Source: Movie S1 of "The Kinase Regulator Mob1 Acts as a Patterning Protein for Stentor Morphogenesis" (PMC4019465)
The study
The authors work on Stentor coeruleus, a giant single-celled ciliate about 1 mm long. A normal extended cell is wine-glass shaped, with a ciliated feeding band (the oral apparatus) at the wide anterior end and an attachment structure (the holdfast) at the narrow posterior end. They knock genes down by feeding the cells bacteria that make double-stranded RNA, and test whether Mob1, a conserved kinase co-activator, has a role in cell form and regeneration.

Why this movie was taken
It shows live cells fed the full-length Mob1 RNAi vector (positions 40–672) for 5 days; companion movies use vectors covering only one half of the gene. Brightfield on a stereoscope, many cells together in one well of a nine-well spot plate, single panel, no fluorescent marker. No control cells are included. The printed clock runs from 0 to about 39 s over 67 frames, about 0.6 s apart. Scale bar 500 µm.

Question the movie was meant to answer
What do the cells look like after 5 days of Mob1 RNAi, in overall shape and in the number and arrangement of their ends, and do they differ from one another?

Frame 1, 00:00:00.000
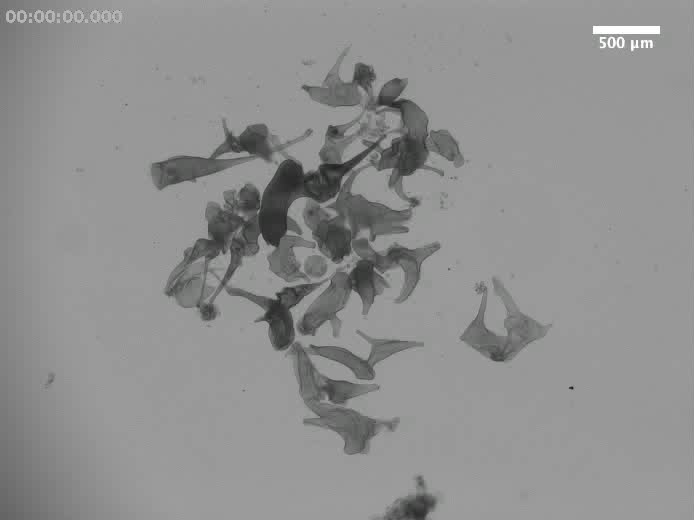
Each Stentor is a single cell whose body plan is held in its cortex: lengthwise rows of cilia and microtubules run from the feeding band at the anterior to the holdfast at the posterior, and contractile myonemes beneath them can shorten the whole cell in milliseconds. That polarity is normally maintained through growth and division, and rebuilt after wounding. Mob1 partners NDR/LATS-family kinases in other eukaryotes; here, double-stranded RNA from the food bacteria should have depleted it for five days, testing whether cells need it to keep one axis with two distinct ends.

Few cells in this frame have the wine-glass form. One beside the cluster, broad at one end and tapering to a narrow tail, comes close. Many others carry two, three or more tapering projections, some set at sharp angles, as in the forked cell below the cluster. The isolated pair of long arms to the side could be one branched cell or two touching cells. A thick, curved, sausage-like cell lacks an obvious tail, so the defects differ between cells. Contraction alone would round a cell up, not branch it, so this looks like disturbed axial patterning. The extra projections are probably posterior-like, but one frame cannot establish their identity, and overlap hides some outlines.

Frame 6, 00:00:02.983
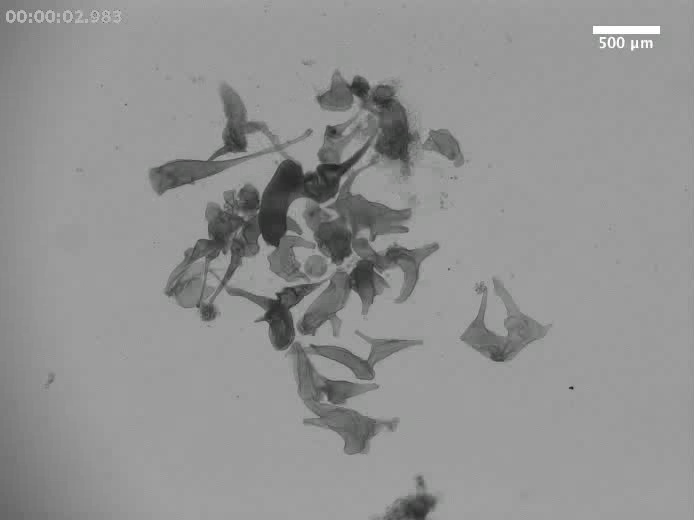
At the top of the cluster, a cell with abnormal projections still contracts fast. Within about 0.6 s its tall arm shortens from about 300 to 140 µm and its pointed side arm draws in to a stub, leaving a compact body that keeps both points. That speed fits a calcium-triggered myoneme contraction, which takes about 20 ms in unwounded Stentor (PMC8017755), and is far too quick for remodelling of the cortex. The contractile machinery probably works and runs into the extra arms, since they shorten rather than vanish. A small dark cell beside it begins to move about 0.6 s earlier and also ends up compact. In the following 0.6 s a leaf-shaped neighbour rounds up, and the dark curved cell below it blurs as its slender lower projections disappear from view; the blur hides whether they shortened or swung away. This run of neighbouring responses suggests that touch or a jolt passed between cells, but the trigger is not visible.

Beside the wine-glass cell, another cell swings its body upward over about 2 s, a slower movement more like ciliary turning or bending. This uncovers the wine-glass cell's long, thin tail, confirming one near-normal outline roughly 1.2 mm long. Most other cells, including the forked ones, hold their shapes, so their branching is not a passing contraction.

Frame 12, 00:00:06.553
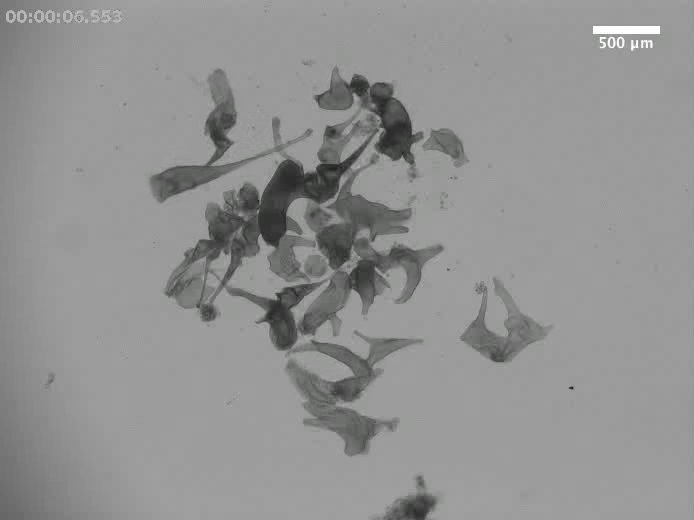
The dark curved cell at the top of the cluster did contract. Its outline sharpens within about 0.6 s into a dense, compact body whose lower and side projections are now short stubs, which settles the shorten-or-swing question. It and its rounded, formerly leaf-shaped neighbour stay compact for the next 3 s, consistent with a quick myoneme contraction followed by slow re-extension by microtubule sliding, which takes 1–2 minutes in normal Stentor (PMC8017755).

Above the wine-glass cell, the turning cell loses contact with a slender process over roughly a second. Its own side arm then folds or rotates against its body, while the freed process swings upright over about 2 s and shows a slightly knobbed, holdfast-like tip. This process emerges beside the sausage-like cell's upper end, so that cell may have a thin tail after all, unless it belongs to a cell beneath.

At the lower edge, a striped cell lying apart from the fork begins to turn. Over the last 1–2 s its broad end leaves the dark cell it was touching, while its tapered arm swings up over the fork. Both ends turn together and gradually, so cilia rather than myonemes probably drive it. The other branched cells keep their shapes.

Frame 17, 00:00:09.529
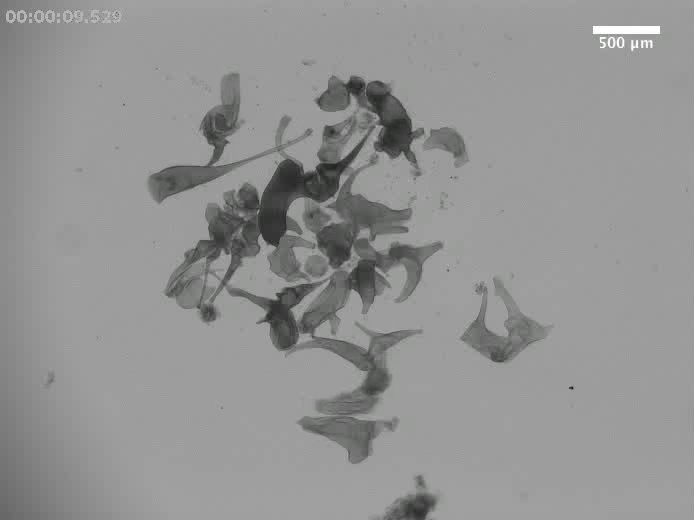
At the cluster's lower edge, the striped cell keeps turning, swinging its broad end through roughly 50° over about 3 s while its tapered arm folds up across the fork, whose own arms hold almost still. That is far slower than a myoneme twitch, so beating body cilia probably drive it, with some bending of the body. Its wide, blunt end and lengthwise stripes, probably ciliary rows, look more anterior-like than its tapered arm, so it may keep one polarity in a bent body. It overlaps the fork now, but the two lay apart at the start, so they are separate cells and the fork's branching is its own. As the broad end pulls clear of the cell below, that neighbour also proves separate and three-cornered, with a blunt lobe, a knobbed prong and a tapering side where two narrow prongs showed earlier.

Near the wine-glass cell, the turning cell's side arm curls into a loop. At the top, the small peaked cell's remaining peak shortens and blunts within about a second, by contraction or turning. Its dark neighbour's lower projection lengthens from about 100 to 175 µm, consistent with early re-extension. The central branched cells keep their shapes.

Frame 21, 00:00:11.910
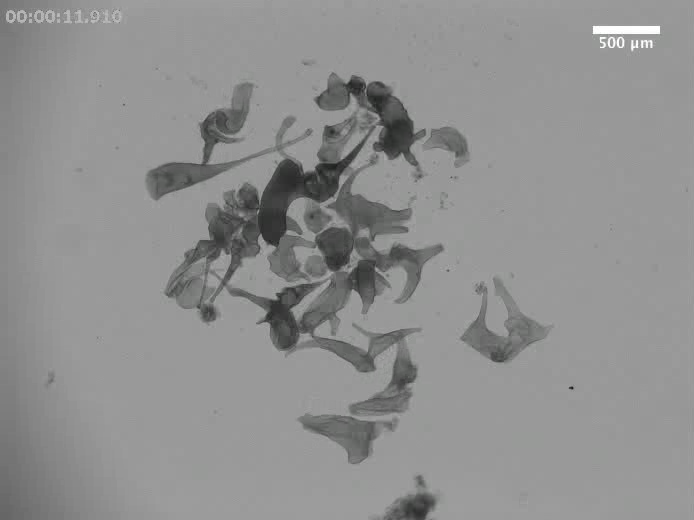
The striped cell at the cluster's lower edge moves its broad end steadily aside by about 250 µm over 2.4 s and uncovers the fork's free, pointed corner. The fork still has three tapering arms meeting at that corner, and they barely move, so its branching was not created by overlap. The striped cell narrows toward one fork arm and broadens into a blunt opposite end. It therefore keeps some end-to-end polarity, though its body is bent. Body cilia are probably pivoting it around its narrow end, perhaps held by a holdfast, but that contact is hidden.

The cell above the wine-glass cell opens its loop into a crook and exposes a slender side projection, so the curl was reversible bending. In the cluster's centre, a dark cell takes on a rounder outline, by turning or partial contraction. Most other branched cells hold their shapes.

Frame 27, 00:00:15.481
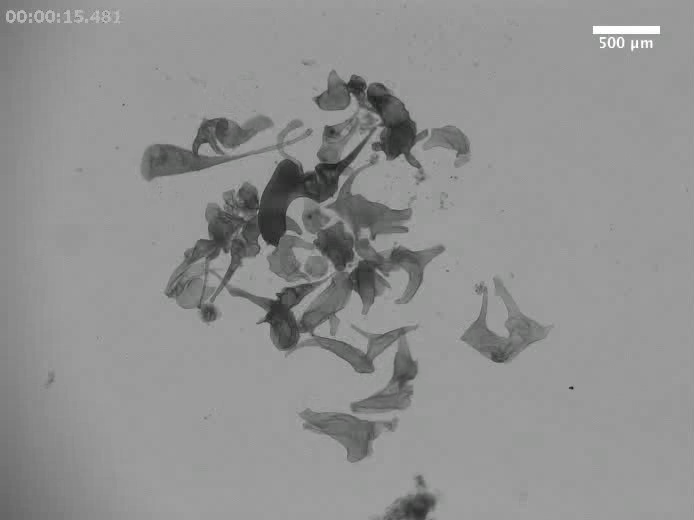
The near-normal wine-glass cell pivots about its tail. Its broad anterior end moves steadily by about 150 µm over 3.5 s, while the tail tip barely shifts. This is what cilia pushing a cell held by a working holdfast would do, though the attachment itself is not resolved. This cell seems to keep one axis with two distinct ends.

The abnormal cell above it rotates its broad, blunt arm down by roughly 40°, while its opposite, tapered leg moves the other way. The gradual, linked motion suggests cilia turning much of the body, probably with some bending, rather than a myoneme twitch. The slender process near the sausage-like cell curls over into a hook, so it is flexible.

The dark central cell changes from rounded to ragged within about a second, by turning or partial re-extension; its rounded shape was therefore temporary. The top cell's peak sharpens again. The fork and the isolated paired-arm form stay branched, supporting stable, cell-to-cell differences in body plan.

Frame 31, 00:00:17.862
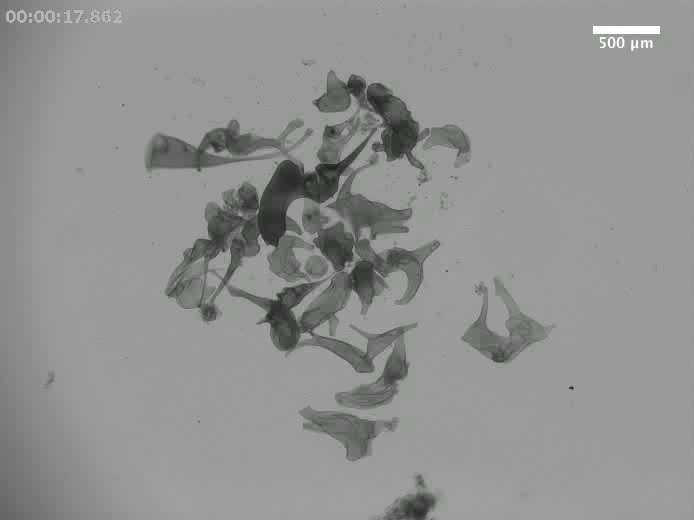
The near-normal wine-glass cell keeps pivoting about its tail. Its broad anterior end sweeps on by roughly 100 µm in 2.4 s, while the tip of its tail hardly moves. The tail now seems to bend sharply near that tip, where it crosses the hooked process, as a flexible stalk would if its end were held. This strengthens the case for a working holdfast, although the crossing partly hides the path of the tail.

The abnormal cell above keeps turning the same way. Its blunt arm drops almost level and meets the hooked process, and its opposite leg swings across the wine-glass body. The smooth motion again fits ciliary turning rather than myoneme contraction.

At the cluster's lower edge, the striped cell swings its broad end about 100 µm further and bends into a crescent, while its narrow end stays nearly in place. It too is probably held there, despite its abnormal shape. The neighbouring fork keeps its three arms, so these motions change cells' posture without erasing their different body plans.

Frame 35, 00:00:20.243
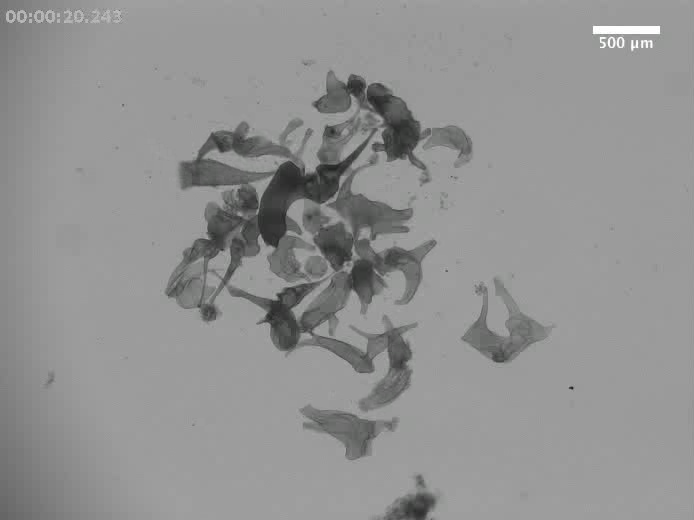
The near-normal wine-glass cell draws its body toward its own tail tip, which stays put. Its broad anterior moves about 250 µm toward the sausage-like cell at a steady 100 µm/s or so, while its knobbed tail tip, still visible beyond that cell, shifts by only about 10 µm. The tail passes out of sight at the sausage-like cell's upper end and must bend sharply to reach the tip. The cell's traced length falls only from about 1.2 to 1.1 mm, so most of the movement is bending of a flexible stalk, probably with slight shortening or tilt; the pace is too even for a myoneme snap. Cilia pushing the body backward against a working holdfast would do this, which strengthens the case for attachment.

The striped cell at the cluster's lower edge probably swings as a whole under ciliary drive rather than about an anchored tail. Over 2.4 s its broad end moves toward its narrow side and the crescent partly straightens, while the narrow end shifts by roughly 150 µm and now crosses the fork's arm. This corrects my suggestion that the narrow end was held in place.

The abnormal cell above swings clear of the wine-glass body, its arm curving downward. The fork and the isolated paired-arm form keep their branches.

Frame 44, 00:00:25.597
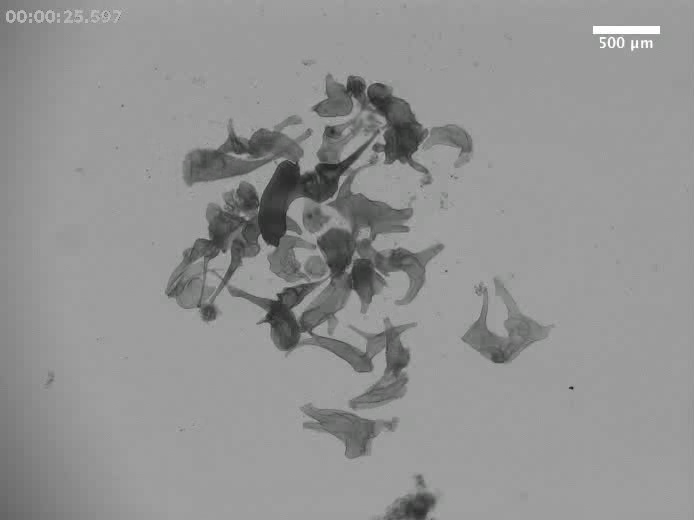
The near-normal wine-glass cell stops advancing and reorients about its fixed tail tip. Its broad anterior end stays within about 100 µm of where it was for 5 s, while its narrowing body tilts and then, over the last second or two, lifts clear of the sausage-like cell's upper end and under the abnormal cell above. Cilia probably drive this gradual turn. The knobbed tip beyond has not moved, which again fits a working holdfast. The traced length eases to about 1.0 mm and the stalk near the tip looks thicker, so the cell is probably also shortening slowly.

The abnormal cell now holds a slender projection upright at the base of its pointed leg, while the blunt bump beside it merges into the lobe. A similar projection stood there at 0 s, so rolling that returns a lasting arm to view explains this better than new growth within seconds.

At the lower edge, the striped cell's broad end narrows to a leaf-like outline, as if rolling edge-on. That makes its "blunt" end partly a matter of viewing angle. The dark central cell becomes rounder again over about a second or more. The contracted dark cell at the top goes on re-extending, its lower projection now about 200 µm. The fork, the three-cornered cell and the paired-arm form remain unchanged.

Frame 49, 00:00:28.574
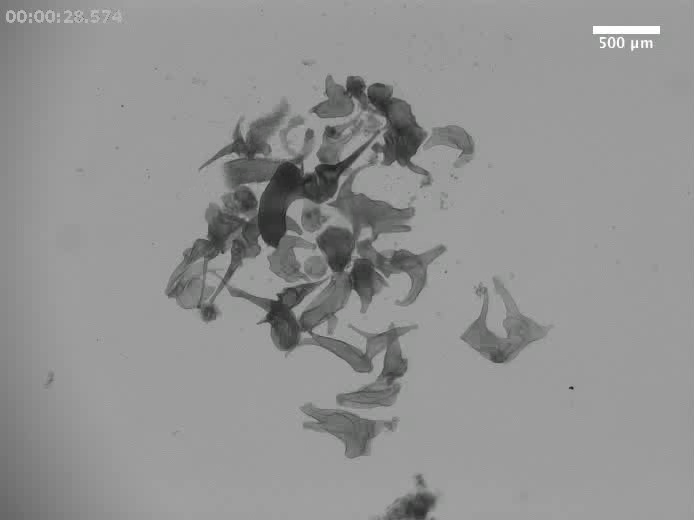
The near-normal wine-glass cell draws back toward its anchored tail tip and shortens. Its broad anterior retreats about 300 µm in 3 s, with roughly two-thirds of that in the last 1.2 s. The traced length falls from about 1.0 to 0.8 mm while the stalk near the tip thickens to around 70 µm, nearly twice its width at the start, so this is real shortening. It is much slower than a myoneme snap; graded contraction of the stalk or cilia pushing the body backward could drive it, with some tilt as the front blurs. The tail now comes into view, curving up to the knobbed tip, which has still hardly moved.

This retreat uncovers a long, pointed arm on the abnormal cell above. The arm meets the slender upright projection and the broad lobe at one junction, so this cell appears to have at least three ends on different axes, provided it is one cell. Its lobe swings upward and out of focus, which supports rolling and tilting as the reason the projection appeared earlier. The neighbour's hooked process and the wine-glass tail together outline a ring.

At the lower edge, the striped cell's leaf-like end swings about 100 µm and looks blunt again, consistent with rolling. The fork and paired-arm form persist.

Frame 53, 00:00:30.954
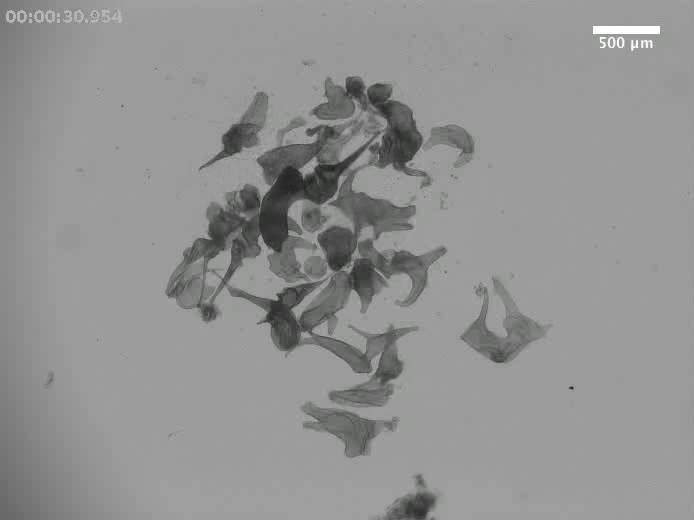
The near-normal wine-glass cell backs past the sausage-like cell's upper end and folds over its own tail, then brakes. Its broad anterior retreats about 250 µm, at nearly 200 µm/s initially and almost nothing in the last 0.6 s. Its rear taper emerges on the far side, and the stalk doubles back to the knobbed tip, which is still within about 20 µm of its starting place. The traced length changes little, from about 0.8 to 0.7 mm, so this is mainly body movement on a folding stalk, probably by reversed ciliary beating against a holdfast that keeps its grip. As its front comes into focus, it shows the oblique, cut-off end expected of a feeding-band region.

The abnormal cell above loses its slender upright projection from view within about 1.2 s, and a blunt bump stands out at the lobe's base. Its pointed arm stays put, which fits rolling about the long axis, so its visible number of ends depends on viewing angle. At the top, the cell that had rounded up beside the dark curved cell regains a pointed outline, and the dark cell's lower projection reaches about 230 µm, both consistent with slow re-extension. The fork and paired-arm form persist.

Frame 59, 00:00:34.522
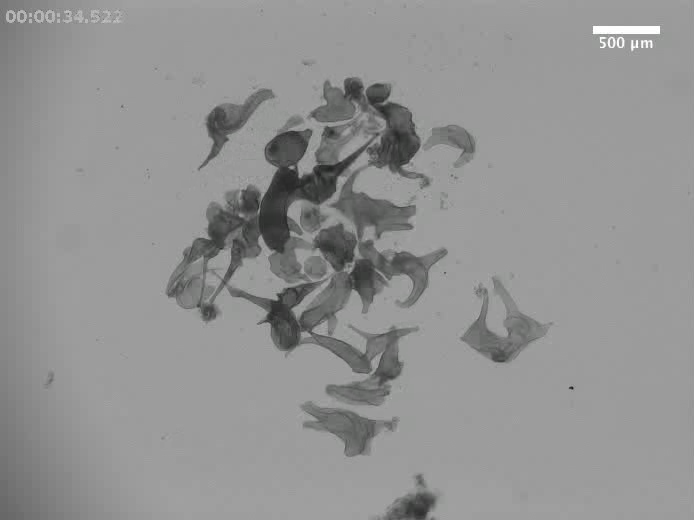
The near-normal wine-glass cell contracts abruptly onto its held tail. It first swings its broad anterior forward about 250 µm over 1.8 s as the folded stalk opens out, its length steady near 0.7 mm, then holds for roughly 0.6 s with a straight-cut front and its thickened tail curled upward. Within about 1.2 s it becomes a compact oval with one short point, around half its previous length. That speed fits a calcium-triggered myoneme twitch, not the gradual shortening and ciliary movement seen before; the trigger is not visible. The front is drawn back toward the tail tip, which stays within a few tens of micrometres of the place it has kept since 0 s. The tip held through turning, folding and a full contraction, so a working holdfast is the best explanation, even in a cell from this treated well.

Above it, the abnormal cell rolls and bends smoothly into an S, with its pointed arm kept. The dark central cell turns ragged again over about a second. The fork and the isolated paired-arm form are unchanged, so contraction and posture leave their branching apart as a lasting difference in body plan.

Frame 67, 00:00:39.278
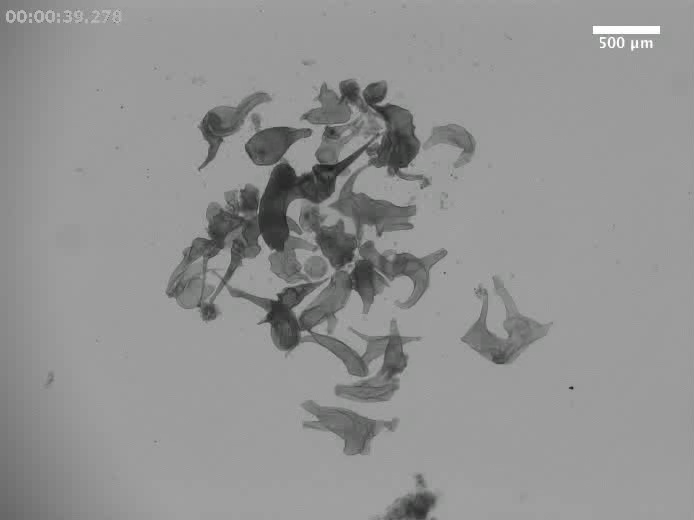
The near-normal wine-glass cell begins to recover from its contraction. Over about 4.8 s its compact oval body draws out into a pear shape, lengthening by roughly a third to about 520 µm. Collapse took about a second or less, so this fits the slow, microtubule-driven re-extension known in Stentor, with some turning. Its broad front moves away while the tail tip stays nearly still, as a held holdfast would require. A faint, knobbed process beside the advancing front is probably the neighbour's hooked process, nudged aside.

The dark curved cell at the top has been re-extending for over 30 s. Its lower projection is now about 260 µm long, close to the longest it showed before contracting, so an abnormal arm can shorten and recover.

At the lower edge, the striped cell pushes its narrow end about 100–150 µm past the fork's arm, mostly in the last 2–3 s, probably by ciliary movement.

The fork, the paired-arm form and the three-cornered cell remain distinct to the end; the last now shows two prongs on one side, a blunt lobe and a knobbed prong, so at least four ends if it is one cell. Stable branching beside one near-normal cell shows a varied, lasting disturbance of body plan, although without controls this movie alone cannot attribute it to Mob1 loss.

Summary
Stentor's cortex combines rows of cilia and microtubules, which support one anterior–posterior axis, with contractile myonemes. This gives several timescales here: myoneme contraction within about a second, ciliary turning and bending over seconds, re-extension over tens of seconds, and a body plan stable throughout the clip. From 0 s, many cells carry several tapering arms, while one has a near-normal wine-glass form. At 2–3.6 s several neighbours at the top contracted in turn: a branched cell, a leaf-shaped cell and a dark curved cell, whose lower projection then took the rest of the clip to regain its length. From about 5 s the striped cell at the lower edge turned gradually, and the abnormal cell above the wine-glass cell rolled and bent, probably driven by cilia. The near-normal cell pivoted, then from about 18 to 31 s drew toward its own tail, shortening from about 1.2 to 0.7 mm as its stalk thickened. It contracted at about 33–34 s and was partly re-extended by 39.3 s. Its tail tip kept its place throughout. The fork and paired-arm form kept their branches from start to finish. Motility, contraction and probably attachment therefore persisted in a population with disturbed form, and some outlines changed only through tilt, rolling or overlap.

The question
The movie answers this partly. Many cells lack a single wine-glass axis and carry extra tapering ends, often at sharp angles. They differ widely: the 0 and 39.3 s frames show a near-normal cell (re-extending by the end), a sausage-like cell, a three-armed fork and a neighbour with about four ends, plus a paired-arm form that could be two joined cells. The 28.6 s frame shows at least three ends on the abnormal cell above the wine-glass cell. Comparing 0, 17.9 and 39.3 s shows that the branching lasts. Exact counts remain uncertain because cells overlap and roll, and brightfield cannot reliably identify each end as oral or posterior. In other work, Mob1 knockdown makes cells disproportionate and then medusoid, with several posterior-like protrusions (PMC13254835, PMC8511388), which is what these shapes resemble. The companion half-gene movies show mostly long, bent cells with fewer branches after 5 days, but they target the same gene and are not controls. Attribution to Mob1 loss rests on other experiments.

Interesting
1. Extra arms may be working posterior ends. The near-normal cell's knobbed tail tip stayed within about 40 µm for 39 s while its body pivoted, folded and contracted, so holdfasts probably still work in this well. Several abnormal arms also end in knobs or clinging debris, and in other work each extra posterior pole has a functional holdfast (PMC8511388). Confidence is high for the near-normal cell and moderate for the extra arms here. Gentle flow could test attachment, and cortical microtubule and oral-cilia staining could test polarity.

2. Contractility seems separable from body form. The branched top cell's tall arm shortened by about half within about 0.6 s, and the dark curved cell's projection shortened and slowly recovered, so myonemes and the re-extension machinery probably reach into abnormal arms. Confidence is moderate to high for contraction, since some turning may contribute. High-speed imaging after a mechanical tap and centrin staining, beside control cells, would test this.

3. Severity varies in one well. Unequal feeding, knockdown or division history could explain why one cell looks near-normal. The variation is clear; its cause is a guess. Isolating cells, following them daily from the start of feeding and then measuring Mob1 transcript in each would separate these possibilities.

